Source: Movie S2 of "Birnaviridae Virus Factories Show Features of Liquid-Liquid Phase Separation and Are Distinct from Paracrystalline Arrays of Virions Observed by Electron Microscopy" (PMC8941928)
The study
The authors examine the physical nature and ultrastructure of the virus factories that form in the cytoplasm of infected chicken fibroblasts (DF-1 cell line), using live confocal imaging, photobleaching and electron microscopy.

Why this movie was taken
It is the treated half of a pair; the other movie shows mock-treated infected cells. DF-1 cells were transfected with GFP1-10, then infected with a recombinant IBDV whose polymerase VP1 carries the GFP11 tag. The two parts together make a fluorescent GFP, so green reports tagged VP1, which the authors use as a marker of virus factories. At 16 h after infection the cells were treated with 4% 1,6-hexanediol, a chemical used to probe the material properties of intracellular structures. Single green-channel panel. Z-stacks were taken about every 20 s; 50 stacks, about 17 min stated. The printed clock (h:min:s) runs from 0 to about 12 min 14 s in the usable frames. Whether the first frame precedes hexanediol addition is not stated. Scale bar 25 µm.

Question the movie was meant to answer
How, if at all, do the GFP-labelled virus factories behave over time in the presence of 1,6-hexanediol?

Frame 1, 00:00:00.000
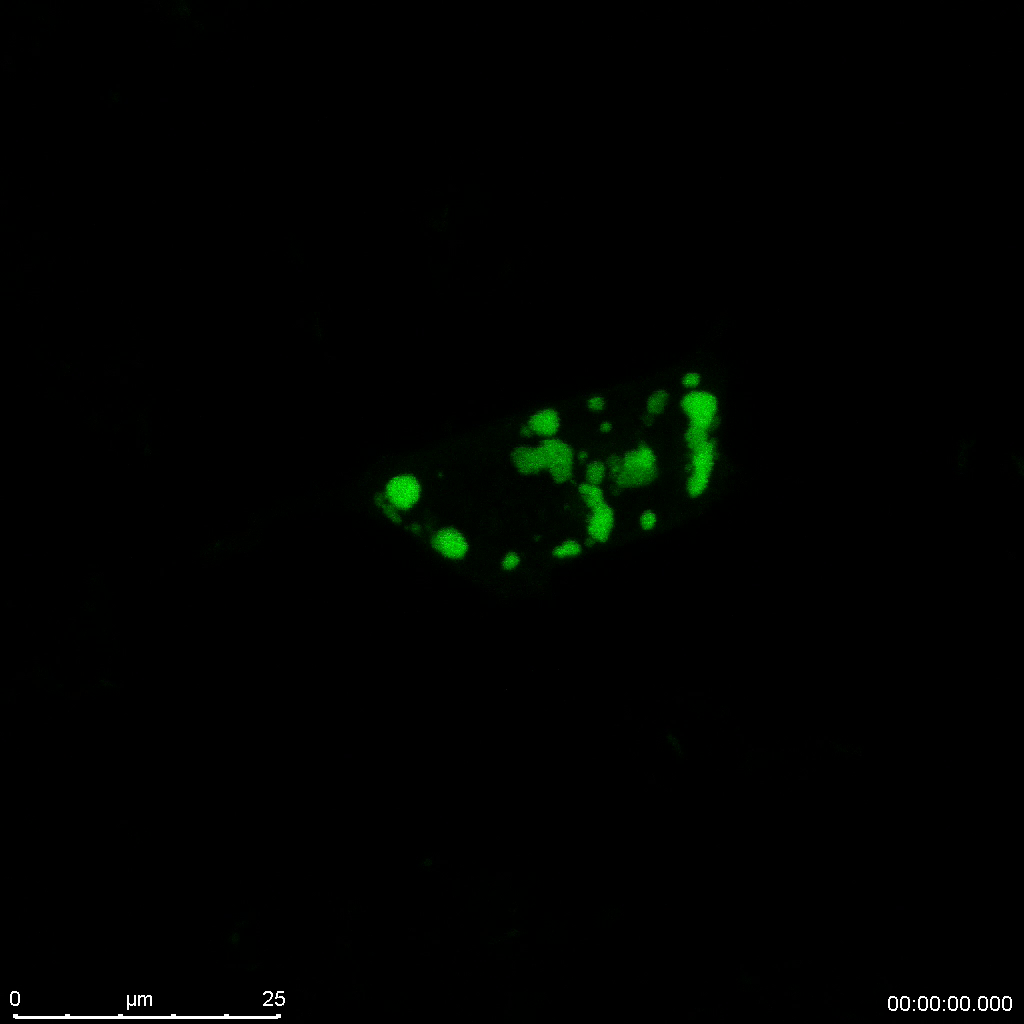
The fluorescent bodies are IBDV virus factories in one infected chicken fibroblast, marked by the viral polymerase VP1. GFP1-10 is essentially dark until it binds the GFP11 tag on VP1, so only cells that are both transfected and infected light up, which probably explains the dark surroundings. IBDV has a double-stranded RNA genome; in other work, VP1 and the RNA-binding protein VP3 associate with it in ribonucleoprotein complexes that carry out RNA synthesis. Factories concentrate these components in the cytoplasm.

The experiment asks what holds the factories together. Hexanediol weakens hydrophobic contacts and dissolves many liquid-like condensates, while gel-like or solid assemblies often resist it. Because split GFP, once assembled, is very stable, VP1 released from a factory should stay fluorescent and spread through the cytosol. Hexanediol also perturbs membranes and other cell structures, so its effect is suggestive rather than proof.

At clock zero the factories are intact. VP1 is strongly partitioned into about twenty bodies over a very faint cytoplasmic pool. Some are rounded and about 3 µm across, as surface tension could produce; others are lobed or chain-like, up to about 10 µm, perhaps touching or incompletely fused. A factory-free area toward one end is probably the nucleus. Whether hexanediol is already present is unknown.

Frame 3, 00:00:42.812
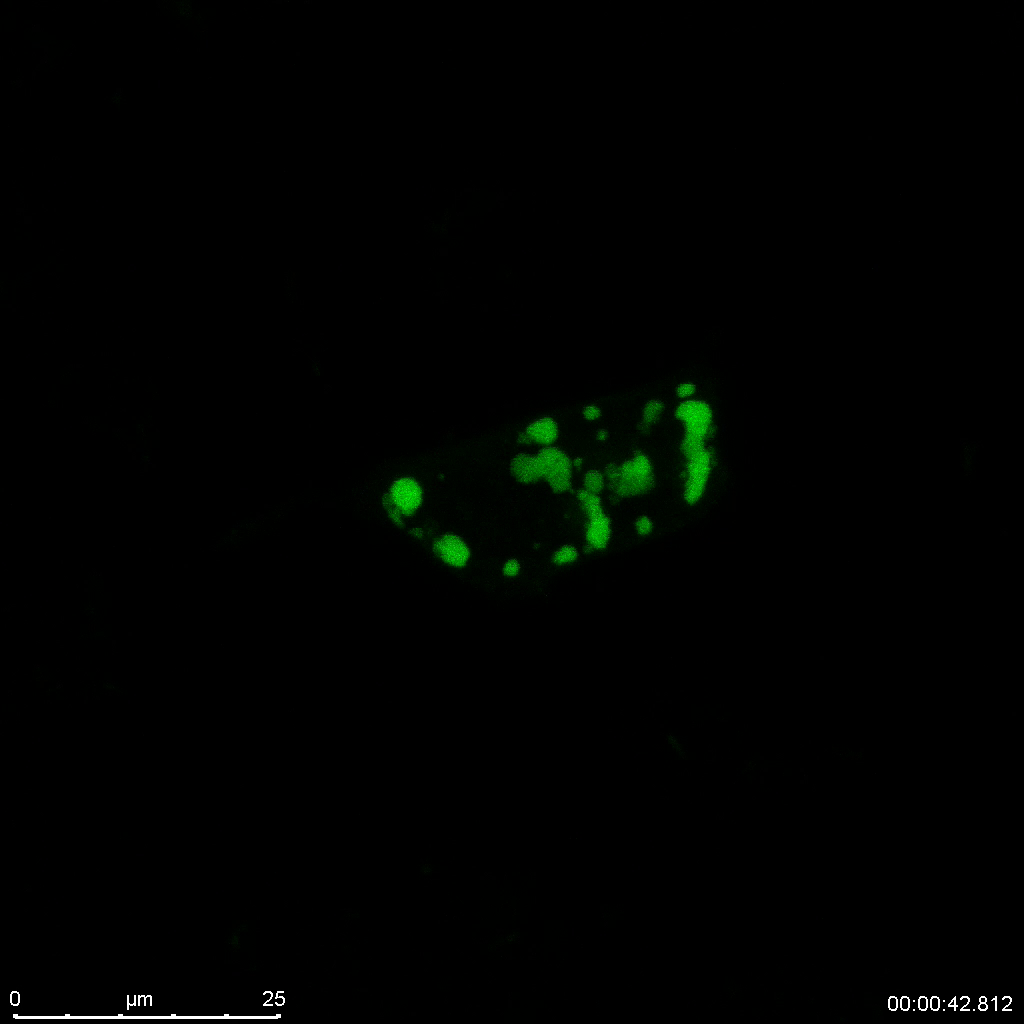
The factories hold together over these first 43 s. Each large body can be followed, the lobed and chain-like ones keep their outlines, and VP1 stays concentrated in them although all dim by about 10%; the faint cytoplasmic pool does not rise. If hexanediol has already reached the cytoplasm, it has not yet released much VP1. If it was only just added, or is still mixing and entering, this interval says little about how the factories are held together. Touching bodies do not visibly fuse or round up either, though 43 s may be too short for a viscous material.

The cell carrying them is starting to contract. Factories at its two ends draw about 0.7 µm closer, which drift of the stage cannot do, while the long thin process at the narrow end and a short one at a corner of the broad end both fade, as if the cell were pulling in its attachments. Retraction by the cytoskeleton or water loss could drive this; a small change in focus or cell tilt may contribute.

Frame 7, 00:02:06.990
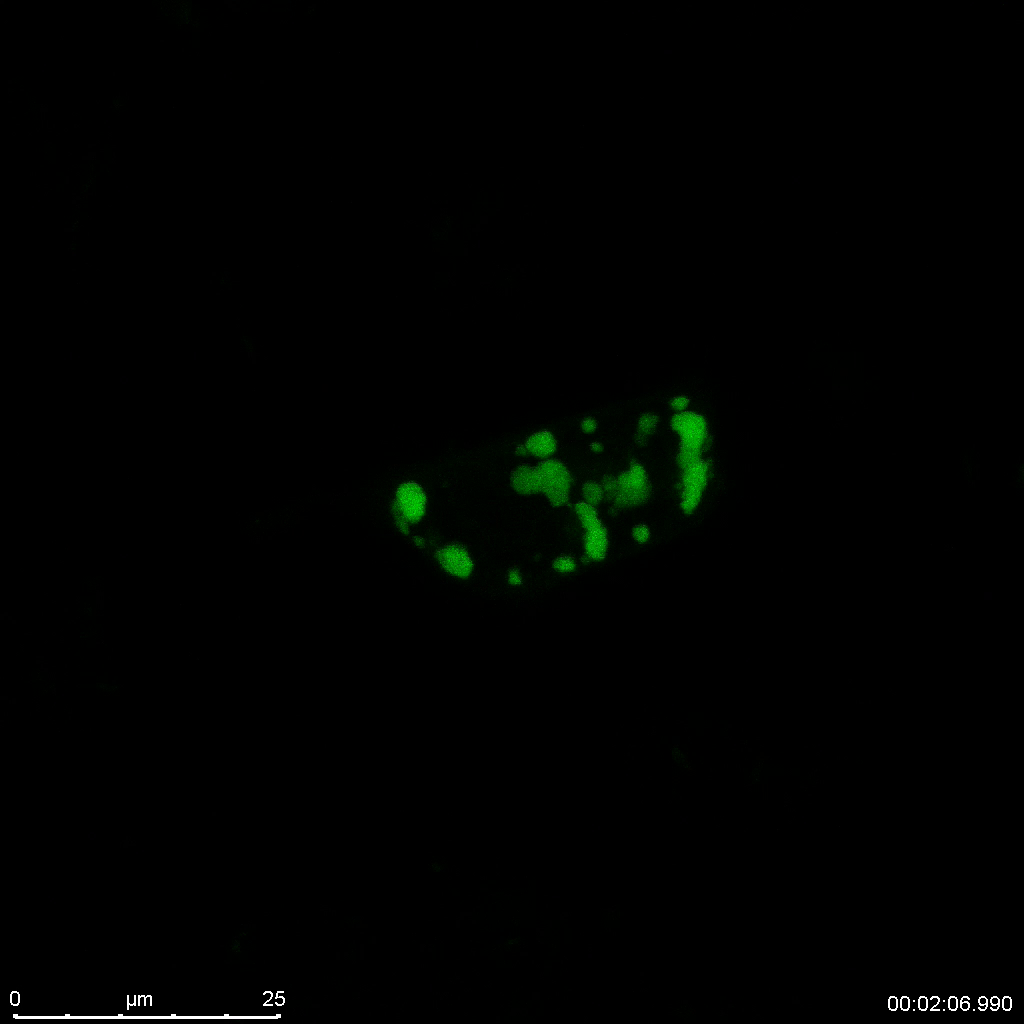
The factories still do not dissolve: by about 2 min the large bodies remain separate and compact, and the lobed and elongated ones have not collapsed into spheres. Their VP1 signal nevertheless fades together, by roughly 10-14% since the last note, the small factory at the cell's lower margin shrinks, and a few of the faintest specks go. The cytoplasmic pool fades too. Such even loss looks like bleaching, but brightness over the first 2 min falls about 19% here against 10% in the mock-treated cell, so slight VP1 loss or changing cell height may add to it. If hexanediol is inside, the cohesion of the large factories is not being rapidly lost.

The cell keeps contracting along its long axis: factories at its two ends draw about 0.9 µm closer, with much less change across the short axis, and the thin processes at both ends go on fading and shortening. The cell is probably rounding in as its attachments retract. The rounded factory at the narrow end becomes oval, perhaps deformed by the shrinking cytoplasm, though a changed optical section through it could look the same.

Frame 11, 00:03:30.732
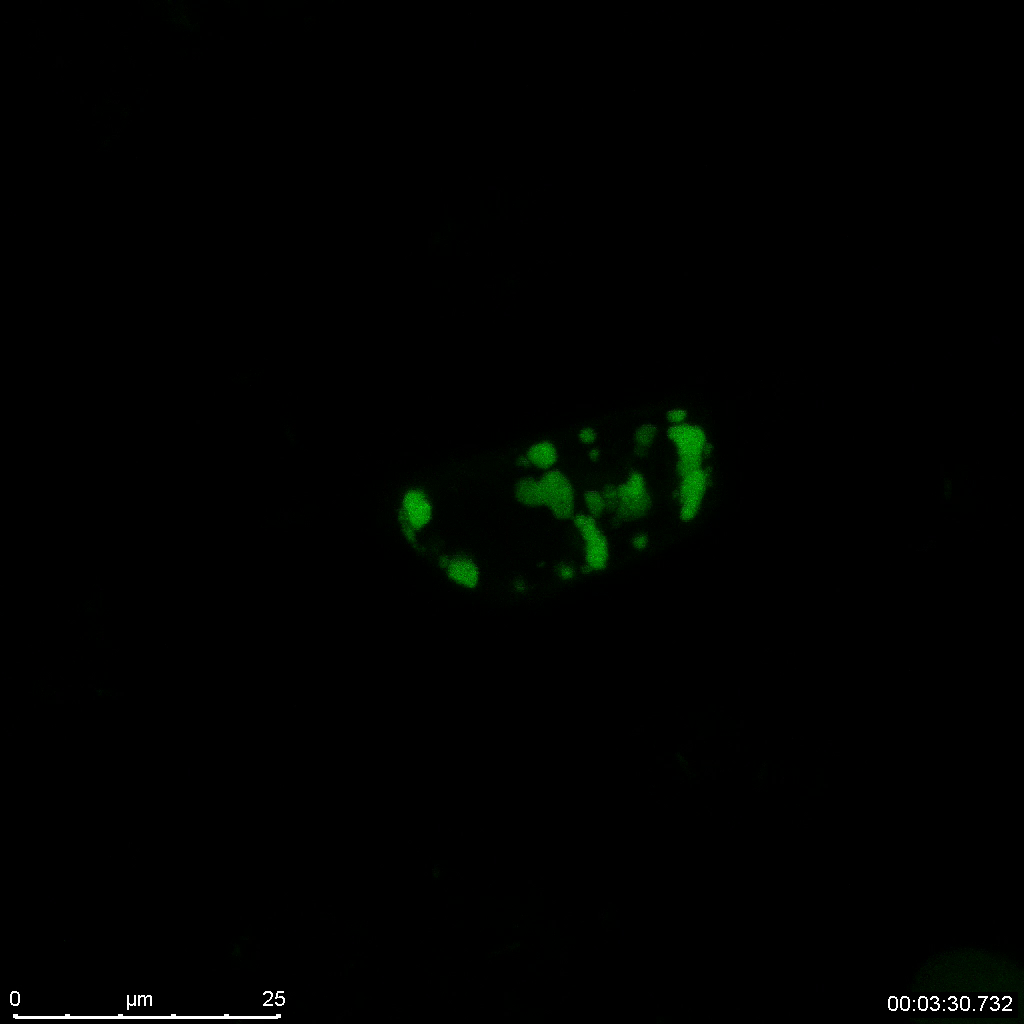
The large factories stay compact at 3.5 min but lose another 11-14% of their VP1 signal together. The lobed, rod-like and chain-like bodies keep their outlines, touching neighbours do not merge, and the cytoplasm does not visibly brighten, so this is gradual fading, by bleaching or slow VP1 loss, and not collapse of the factories. The small factory at the lower margin, already shrinking, fades steadily almost to nothing, and its neighbour shrinks too. Meanwhile, a thin strip of VP1 signal along the narrow end of the cell and a small body beside the nearby large factory become clearer. Loss in one place with gain in another favours a cell that is tilting or changing height over general dissolution, though selective VP1 loss from small factories remains possible.

The two ends draw closer by a further 0.6 µm, mostly as the narrow end moves inward, and the long process there is now a faint trace, so contraction with retraction of the cell's attachments continues.

A faint, smooth, rounded object enters at the field's far edge only in the latest frame. It may be a detached, rounded or blebbing cell, but its origin and any link to hexanediol are unclear.

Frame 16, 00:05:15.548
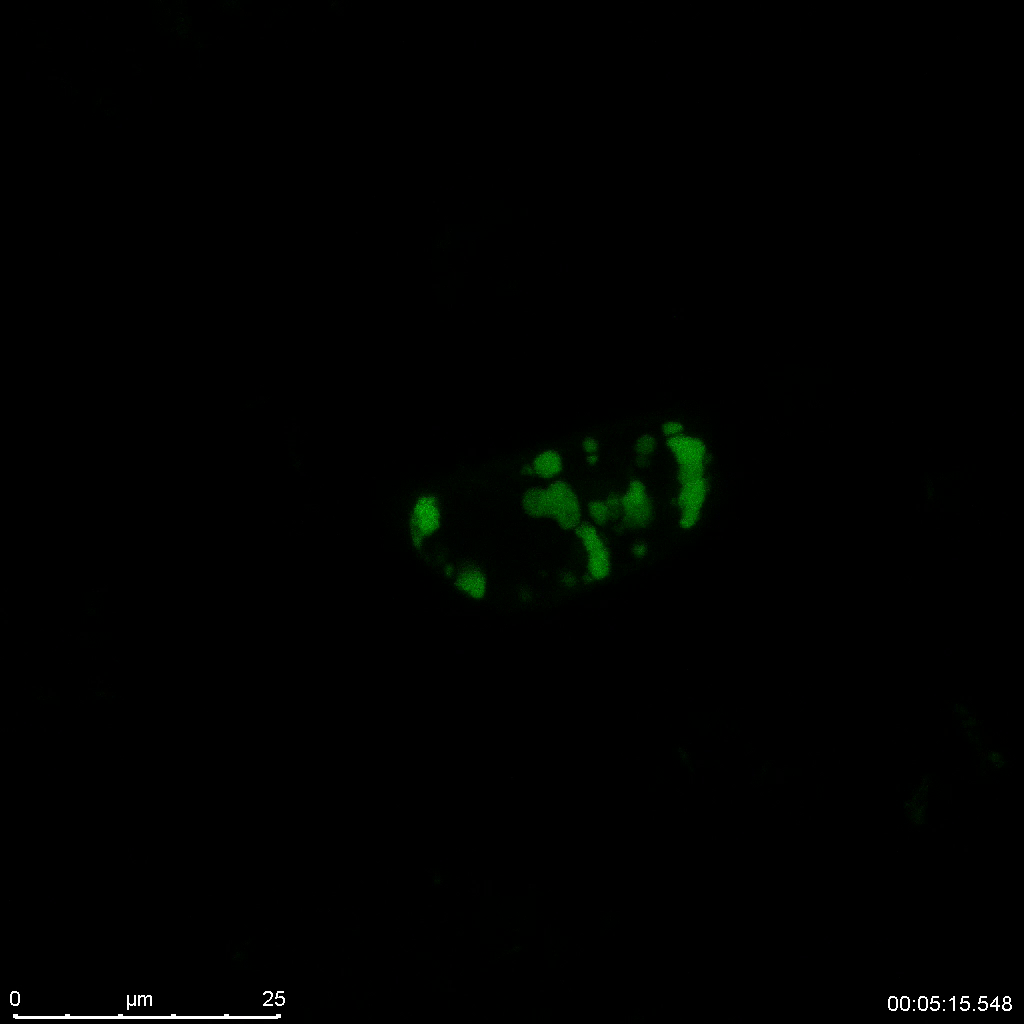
The large factories keep their lobed and rod-like forms past 5 min, so no rapid dissolution is seen, but their VP1 signal goes on fading together, by about 13%. Where the three-lobed central factory meets the rod beside it, the two remain distinct, with no sign of fusing or rounding. If hexanediol is inside the cell, this argues against weak hydrophobic contacts alone holding them together, although the movie cannot show the dose reaching them. The mock-treated cell's factories also keep their shapes but fade more slowly, by about 6% over this interval, so bleaching alone may not account for the loss unless illumination differed.

The cell goes on shortening. The two ends come about 0.9 µm closer, and inward movement is greatest at the narrow end, smaller in the centre and almost nil at the broad end. The long process at the narrow end is no longer visible. Such graded compression suggests the factories are carried passively by the surrounding cytoplasm. The narrow-end factory becomes a tapered wedge, perhaps squeezed or cut at a different height.

A second small body at the lower margin dims gradually without the cytoplasm brightening, again consistent with focus change, bleaching or slight VP1 loss.

The rounded object drifts inward, then disappears within about a minute, so it was probably floating material, not an attached cell.

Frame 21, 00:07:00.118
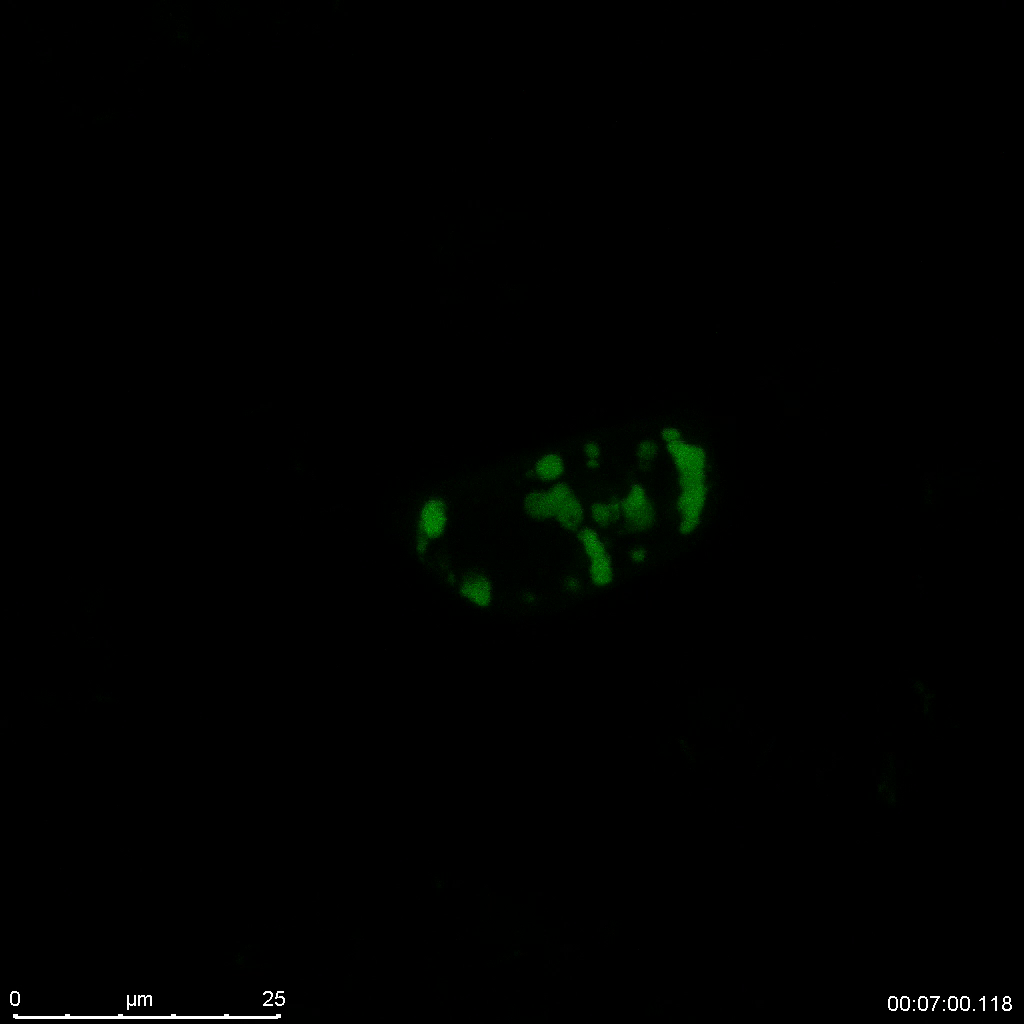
The factories still resist dissolution at 7 min. The lobed, rod-like and chain-like bodies stay compact, losing another 11-14% of their VP1 signal together, and the cytoplasm around them does not brighten. A small body at the broad end comes almost into contact with the long factory beside it but keeps its own outline. The three-lobed factory and its neighbouring rod also stay distinct. If hexanediol is inside the cell, this fits cohesion that does not depend only on weak hydrophobic contacts, or slow, gel-like material, though shape alone cannot prove it; in other work these factories recovered within about 140 s of photobleaching, as a liquid would (PMC10218678).

The cell's contraction is running out. Its ends come only about 0.6 µm closer in 105 s, about a third of the rate at the start and again mostly through inward movement of the narrow end, while the cell widens slightly across its short axis and its outlined area hardly changes. The cell is now changing shape more than shrinking, with the factories still carried by the cytoplasm.

The tapered narrow-end factory now resolves into an oval body with a smaller one below it, so the earlier wedge may have been two adjacent bodies or a different optical section rather than a squeezed factory.

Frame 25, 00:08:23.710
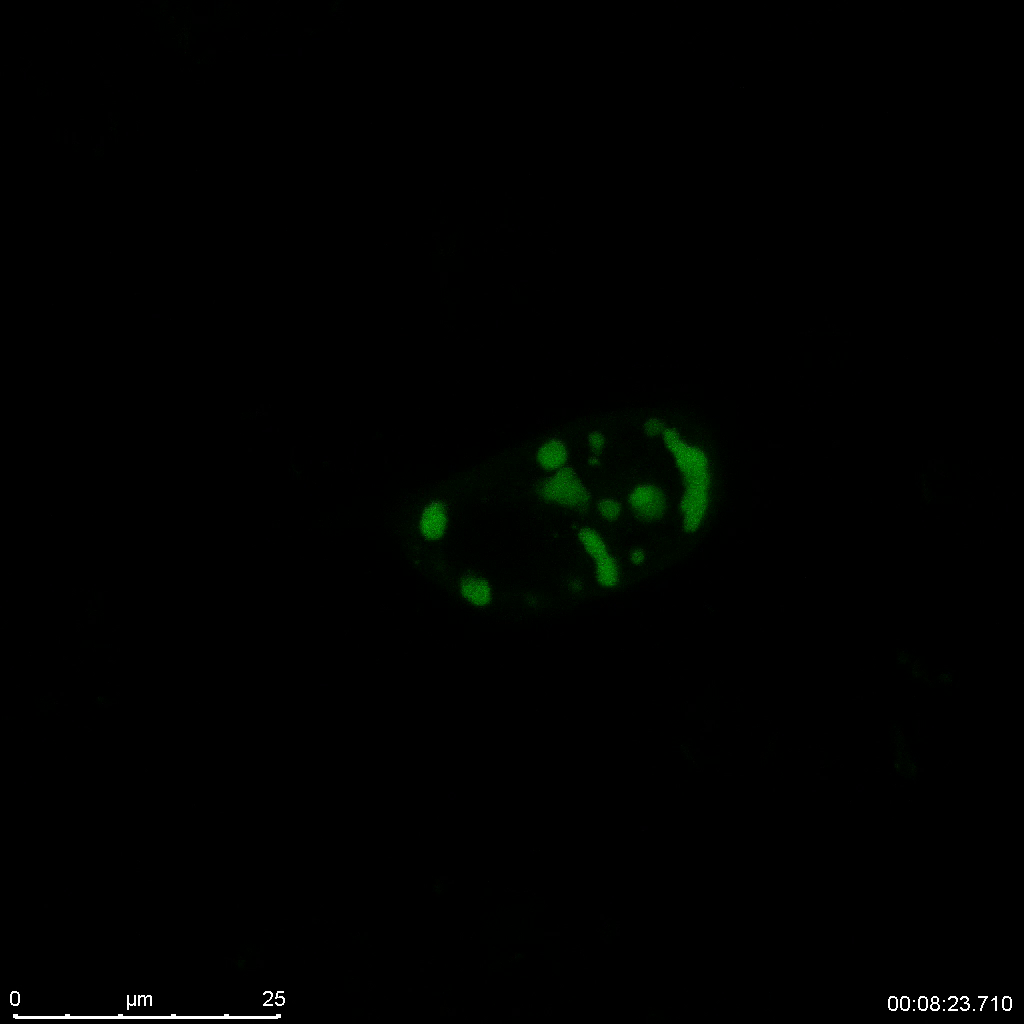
The factories still keep VP1 concentrated at 8 min 24 s, but the cell holding them shifts abruptly. From about 7:20 its outline stops shrinking and begins to widen slowly, while the thin VP1 strip and small bodies at the narrow end fade. Then, within the last 20 s, the outline grows by about 9% and factories along the upper side move outward by about 1-2 µm while the rod and lower-margin factories barely move. The cell probably bulged, swelled or tilted there, opening a gap between the rod and the formerly three-lobed factory.

In the same step that factory becomes triangular, and an irregular neighbour and the small lobed body beside it look rounder. All the large factories also brighten together by about 8-15%, reversing minutes of fading, and the cytoplasmic pool brightens by a similar fraction. Dissolving factories would dim as the pool rises, so this joint gain points to a change in cell height that brings more VP1 into the optical section. Material outside the cell does not brighten, so it is the cell that changed. Relaxation of liquid-like material could still contribute to the rounding.

The two ends no longer draw closer, so the earlier shortening has stopped.

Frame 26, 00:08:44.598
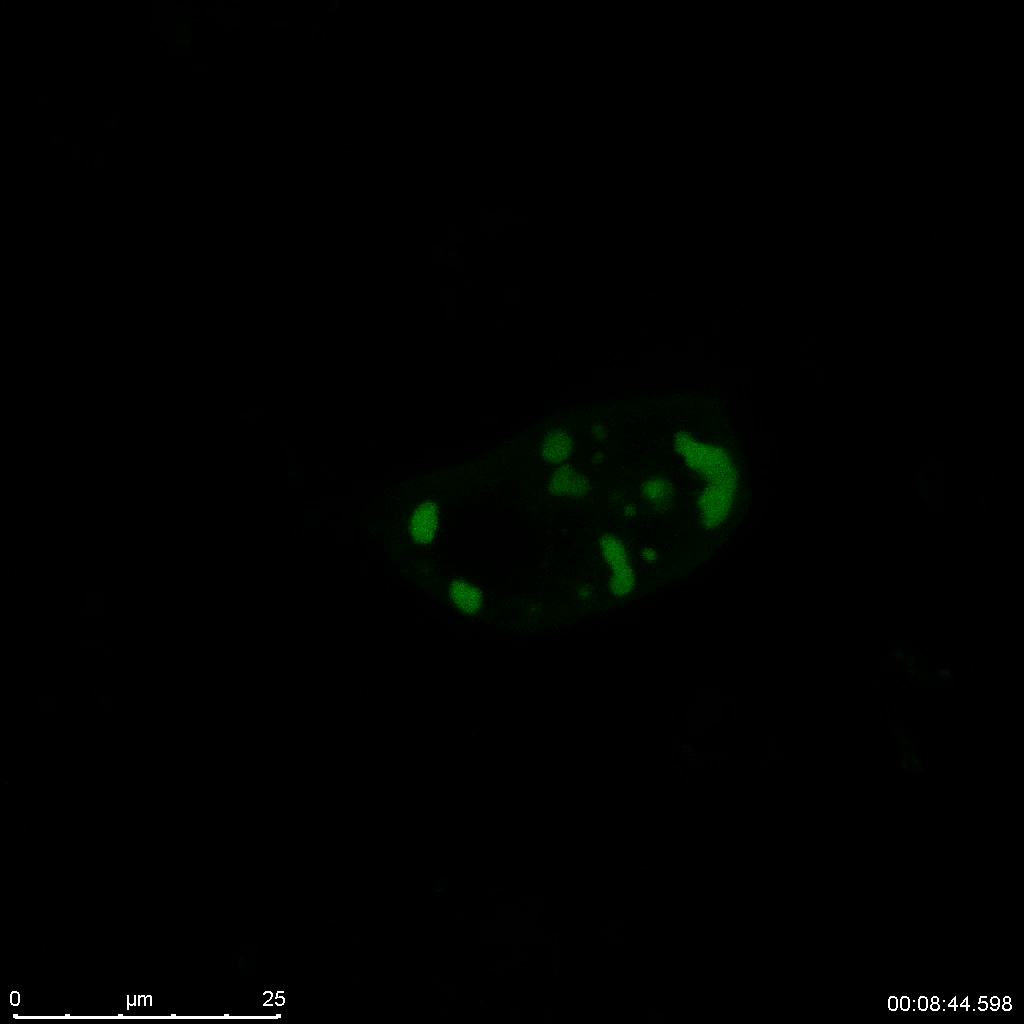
The cell now expands abruptly, most probably by swelling or flattening, and reverses much of its earlier shortening within about 20 s. Its outline gains about a quarter in area, factories at the two ends move about 3 µm apart, and those along the upper and lower margins separate by about 1.5-2 µm. The presumed nuclear region widens too and stays darker than the cytoplasm, so the nucleus still excludes VP1. Expansion all round makes the previous step look more like the start of whole-cell swelling than a simple tilt. Hexanediol can perturb membranes, so water entry after loss of membrane control is a plausible guess.

The factories begin to give up VP1 to the cytoplasm. Their summed signal falls by roughly a fifth, several central bodies shrink or dim, and the total in the cell falls only about 5%: the diffuse pool gains about 30%, hidden to the eye because it is spread over a larger area. This is what partial dissolution into an intact cytoplasm should look like, although changed cell height could contribute. The rod and the two narrow-end bodies keep similar sizes. The long broad-end factory thickens and bends, while the small body beside it is no longer separately visible; fusion cannot be told from a new optical section.

A barely detectable haze of signal appears just outside the cell along the upper margin near the broad end, perhaps the first VP1 to leak out.

